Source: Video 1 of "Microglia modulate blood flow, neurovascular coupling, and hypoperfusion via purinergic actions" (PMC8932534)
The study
The authors use in vivo imaging, microglia depletion, transgenic mice and drugs to ask whether microglia, the brain's resident immune cells, have a part in the control of cerebral blood flow.

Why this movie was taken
It belongs to the first, descriptive part of the study, and no stimulus or treatment is described for it. The cerebral cortex of living adult CX3CR1-tdTomato reporter mice was imaged by two-photon microscopy through a cranial window. Red is tdTomato, expressed in microglia after tamoxifen induction. Green is FITC-dextran (70,000 mol wt) injected intravenously, which fills the blood vessels. Two fields are shown side by side; they come from different parts of the vascular tree and include first- or second-order capillaries, but which vessel is which is not labelled. The printed clock runs from 00:00 to 00:27 min, read here as 27 minutes at about one minute per frame. There is no scale bar in the frames.

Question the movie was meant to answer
How do microglial processes near blood vessels behave over time, at different segments of the vascular tree?

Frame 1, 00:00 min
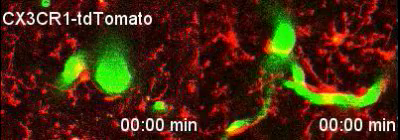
Microglia tile the cortex, each holding a small soma in place while fine processes extend, retract and sample the tissue around them. In other work, this baseline surveillance is driven by actin and sustained by the tonically active potassium channel THIK-1. P2Y12 receptors steer processes toward an ATP source, but blocking them left ordinary surveillance unchanged in slices (PMC5783715). Some processes reach the vessel wall, where endothelium, mural cells (smooth muscle or pericytes) and astrocyte endfeet together regulate flow. The movie asks whether these contacts are stable or keep changing, and whether this differs between vascular segments.

At the start the tissue looks unprovoked: tdTomato cells in the parenchyma are branched, two in the second field having a clear soma with radiating processes, and none crowd toward a site of injury. FITC-dextran stays within the lumens, with no obvious leak. In the first field, a compact tdTomato body sits between a wide vessel and its narrower neighbour, and a thin strip follows the wide vessel's edge across a dark gap, probably its unlabelled wall. In the second, tdTomato hugs the side and lower end of a wider lumen and runs lengthwise along a narrow, curved vessel, probably a capillary. Overlapping signal there may mean close apposition or merely cells above or below the lumen. Perivascular macrophages also express CX3CR1, so the elongated wall-hugging profiles may not all be microglia.

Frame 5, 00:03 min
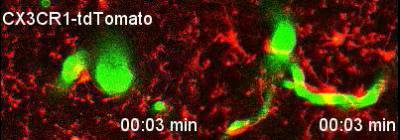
Within three minutes, microglia remodel their fine processes while their cell bodies and main vessel contacts stay in place, which fits baseline surveillance rather than recruitment. In the first field, the compact tdTomato body stays between the two vessels. Below it, processes that began as a short, mostly vertical cluster fill in sideways over the second and third minutes, reaching toward the wide vessel's lower edge. The strip along that edge persists but looks thinner and fainter. Local actin-driven extension and retraction would act at this speed, although a small focal shift could also bring existing branches into view.

In the second field, the radiating soma and the lengthwise tdTomato along the curved vessel barely change. That persistence suggests a stable apposition, by microglia or a perivascular macrophage, alongside more mobile tips. FITC-dextran remains within the lumens, and slight changes in the wide vessel's outline are too small to call a diameter response.

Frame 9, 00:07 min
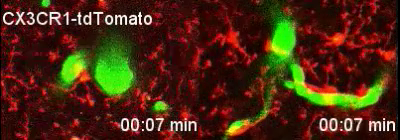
Microglia keep reshaping their distal processes beside the wide vessel while the larger contacts hold, so motility at the wall appears local. Just beneath that vessel, a tdTomato process lies mostly along the edge until minute four. It looks shorter and fainter at minute five, then by minute six has a short arm pointing away from the wall, which persists at minute seven. One end thus seems to stay near the wall while the rest re-explores the parenchyma, probably through actin-driven branching and retraction, although a process entering from another depth could look similar. The process below the compact body also builds up: its spots merge, its lower tip lengthens slightly into the parenchyma, and by minute seven it joins a thin stalk running up toward the body. Neither outgrowth converges on a vessel.

The compact body between the two vessels remains in place. In the second field, tdTomato still runs along the curved vessel, strengthening the case for a long-lived apposition there, though not its identity as microglia. FITC-dextran shows no obvious leak. The first field's wide lumen stays close to its minute-three size, a few per cent above the start, too little to call dilation.

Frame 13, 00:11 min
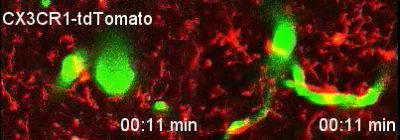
Microglia now show both halves of the surveillance cycle beside the wide vessel: one branch withdraws while another extends, and the wall contact outlasts the first. The short arm that pointed into the parenchyma at minute seven is reduced to a detached-looking spot at minute eight and has all but gone by minute nine, leaving a strip along the vessel's lower edge through minute eleven. This supports the earlier reading of a held contact with a mobile side branch, probably with actin disassembling in the retracting arm, although the arm may instead have left the focal plane.

Meanwhile the process descending from near the compact body becomes one continuous, thicker branch. Between minutes seven and eleven its tip advances by about a fifth of the wide lumen's width, into parenchyma rather than toward a wall, which fits growth at the tip. On the wide vessel's other flank, a branch sends a tip up beside the lumen at minutes nine and ten, while its older sideways arm above the small neighbouring vessel stays. Contact with either wall is not resolved.

In the second field, the lengthwise apposition and radiating somata hold. No dextran leaks. Both lumens in the first field measure slightly larger by minute eleven, the wide one by about 17% in area since the start, but depth could contribute and a flow response cannot be inferred.

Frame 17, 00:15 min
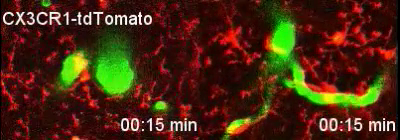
Microglia add new coverage beside the narrower vessel of the first field at the end of this interval, while the older contacts hold. At minute fifteen, tdTomato spreads up the flank facing the wide vessel, and its area there about doubles from one minute to the next. The compact body just below, its arms and the strip under the wide vessel do not change to match, which favours a process spreading along the wall. Both lumen outlines also shift, however, so a cell entering from another depth remains possible. The descending process keeps the length it had reached, and its tip becomes knobbed.

In the second field, tdTomato hugging the side of the wider lumen holds, but its overlap at the lower end shrinks by about a fifth by minute fifteen. The nearby radiating cell flexes the tip of the branch pointing toward that lumen. A dark gap remains throughout, so this branch makes no visible new wall contact. It could still join the wall-hugging signal at another depth, and that signal could instead belong to a perivascular macrophage. The apposition along the curved vessel also holds. No dextran leak is evident, and no lumen shows a lasting change in calibre that would tie the new coverage to vascular tone.

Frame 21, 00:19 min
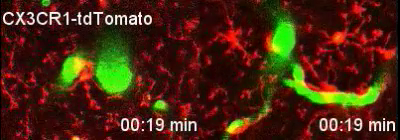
Microglia keep the walls in the first field under sampling while individual branches relocate. On the wide vessel's flank away from its narrower neighbour, an elongated process advances its tip along the lumen between minutes sixteen and nineteen, by about a quarter of the lumen's width, as the part behind it thins. By nineteen a compact spot sits beside the wall, further along than before. This looks like a process shifting its sampling point through growth ahead and retraction behind, though parts crossing the focal plane could look similar. The strip beneath the lumen persists.

Between the two vessels, tdTomato keeps filling the gap above the compact body and covers most by minute nineteen, continuing the spread that began at fifteen. Overlap on the narrower lumen recedes at nineteen, when both lumen outlines are also smaller, so a depth shift may add to the effect. This is not evidence of constriction. Below, the thin arc that curved away from the descending process fades, leaving that process as the main branch.

In the second field, the curved-vessel apposition holds. TdTomato overlap at the wider lumen's lower end weakens further, but its side contact remains, and the neighbouring radiating cell loses a fine lower arm. No dextran leak is evident.

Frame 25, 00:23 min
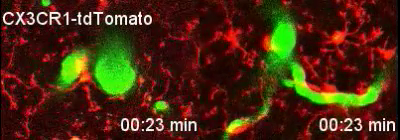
Microglia keep a steady hold between the two vessels of the first field while reshaping the free edge of that contact. The compact tdTomato body stays wedged there, with thin arms following the facing lower edges of both lumens throughout, so one cell may touch two vessels, though joined signal at this resolution could come from more than one cell. Its upper part, already filled in, reaches higher beside the narrower vessel at minutes twenty-one and twenty-two, then looks shorter at twenty-three. The process descending beneath it keeps its stalk while its end spreads into a foot, probably through local actin turnover at the tip. The strip under the wide vessel and the compact spot on that vessel's flank also persist.

Both lumens are larger at minute twenty-three than a minute before, by about a tenth in area for the wide one and a quarter for the narrower. Dilation is possible, but their outlines have shifted together before, so a change of depth could also explain this.

In the second field, the curved-vessel and wider-lumen side appositions hold, without clear dextran leak. The wider lumen is also larger at twenty-three, but whether the two fields were recorded together is not stated, so a shared cause cannot be inferred.

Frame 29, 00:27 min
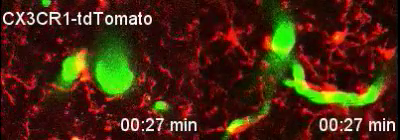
Microglia end the recording much as they began it, with long-held wall appositions and restless fine tips. In the first field, the process descending from near the compact body keeps its stalk, while its end extends sideways and turns up toward the wide vessel from minute twenty-five, forming a small hook by twenty-seven. Actin-driven growth at the tip probably reshapes it, but a gap still separates it from the strip under the lumen, so no new contact is seen. On the vessel's other flank, a small process near the wall changes from a compact spot to a thin fork.

TdTomato again reaches higher beside the narrower vessel at minutes twenty-six and twenty-seven. Both lumens had already lost their minute-twenty-three enlargement by twenty-four, so it lasted a single frame. A depth shift is one explanation. Vasomotion is another: in awake mice it runs at about 0.05 to 0.25 Hz (PMC12361817), far too fast for one frame a minute to follow.

In the second field, the curved-vessel and side appositions persist, and overlap at the wider lumen's lower end returns, so its earlier weakening was not lasting withdrawal. Both fields thus combine durable contacts with mobile branches, but unlabelled segments prevent a comparison by vessel order, and no effect on flow is shown.

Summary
Microglia survey the resting cortex by holding their somata in place while fine processes extend and retract, probably through local actin turnover. Some tdTomato cells also lie along vessel walls, where endothelium, mural cells and astrocyte endfeet regulate flow. In the first field, a compact body stays between two vessels for all 27 minutes. A process below it grows into the parenchyma until about minute ten, then holds its length, and its end forms a hook between twenty-five and twenty-seven. Beneath the wide vessel, a side arm appears by minute six and has all but gone by nine, while a wall strip remains. On that vessel's flank, a process moves its tip along the lumen from sixteen to nineteen and is forked by twenty-seven. At minute fifteen tdTomato spreads beside the narrower vessel and stays there to the end. Growth along the wall is likely, but a cell entering from another depth is possible. In the second field, the lengthwise apposition on the curved vessel persists, while overlap at the wider lumen's lower end weakens from about fourteen and returns by twenty-seven. No mass convergence on a vessel or dextran leak is evident.

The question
The movie answers the question partly. Near vessels, tdTomato cells combine appositions lasting the whole recording with branches that change within minutes. Pixels just outside the lumens turn over less than those farther away: start-to-end overlap is 0.37 against 0.24 in the first field and 0.45 against 0.32 in the second, although thick wall-hugging profiles contribute. The first field changes more, but much of that difference is already present between consecutive frames, where noise counts too. Minutes zero, nineteen and twenty-seven show the lasting appositions. Minutes six to eleven, fourteen to nineteen and twenty-five to twenty-seven show remodelling best. A comparison by vascular segment is not possible, because vessel order is unlabelled, only two fields are shown, and small depth shifts can mimic movement. Lumen areas fluctuate modestly here, whereas hypercapnia roughly doubles the control lumen in another movie of this study. True wall contact, cell identity and any effect on flow remain unresolved.

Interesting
1. One microglia may touch two vessels: the compact body's arms follow both facing edges, and from minute fifteen its upper part seems to cover more of the narrower vessel. It could sample or coordinate both walls. Proximity is clear, but single-cell identity is uncertain. Sparse labelling with z-stacks, then laser ablation of that cell while measuring both diameters at several frames per second, would test this.

2. Wall appositions seem to outlast nearby branches (minutes six to eleven), suggesting local anchoring, perhaps by adhesion or purinergic signalling. In other work, microglial somata associate with capillaries partly through P2RY12 and PANX1 (PMC8421455), whereas blocking P2Y12 spares baseline surveillance (PMC5783715). Blockade might therefore shorten wall contacts without slowing free tips. My confidence is moderate, because focus drift could contribute. Depth-corrected volumetric imaging with an endfoot or basement-membrane label, before and after P2Y12 blockade, would measure contact lifetime.

3. A tdTomato cell runs along the curved, probably capillary vessel throughout. It may be a capillary-associated microglia or a perivascular macrophage. In other work most CX3CR1-positive brain cells lacked the macrophage marker CD206, and CD206-positive cells lay mostly on large vessels and meninges (PMC8421455), which favours microglia if this is a capillary. Persistence is certain within this recording; identity is not. Finding the same cell again after fixation and staining for P2Y12, CD206 and laminin would separate them and place the cell inside or outside the parenchymal basement membrane.

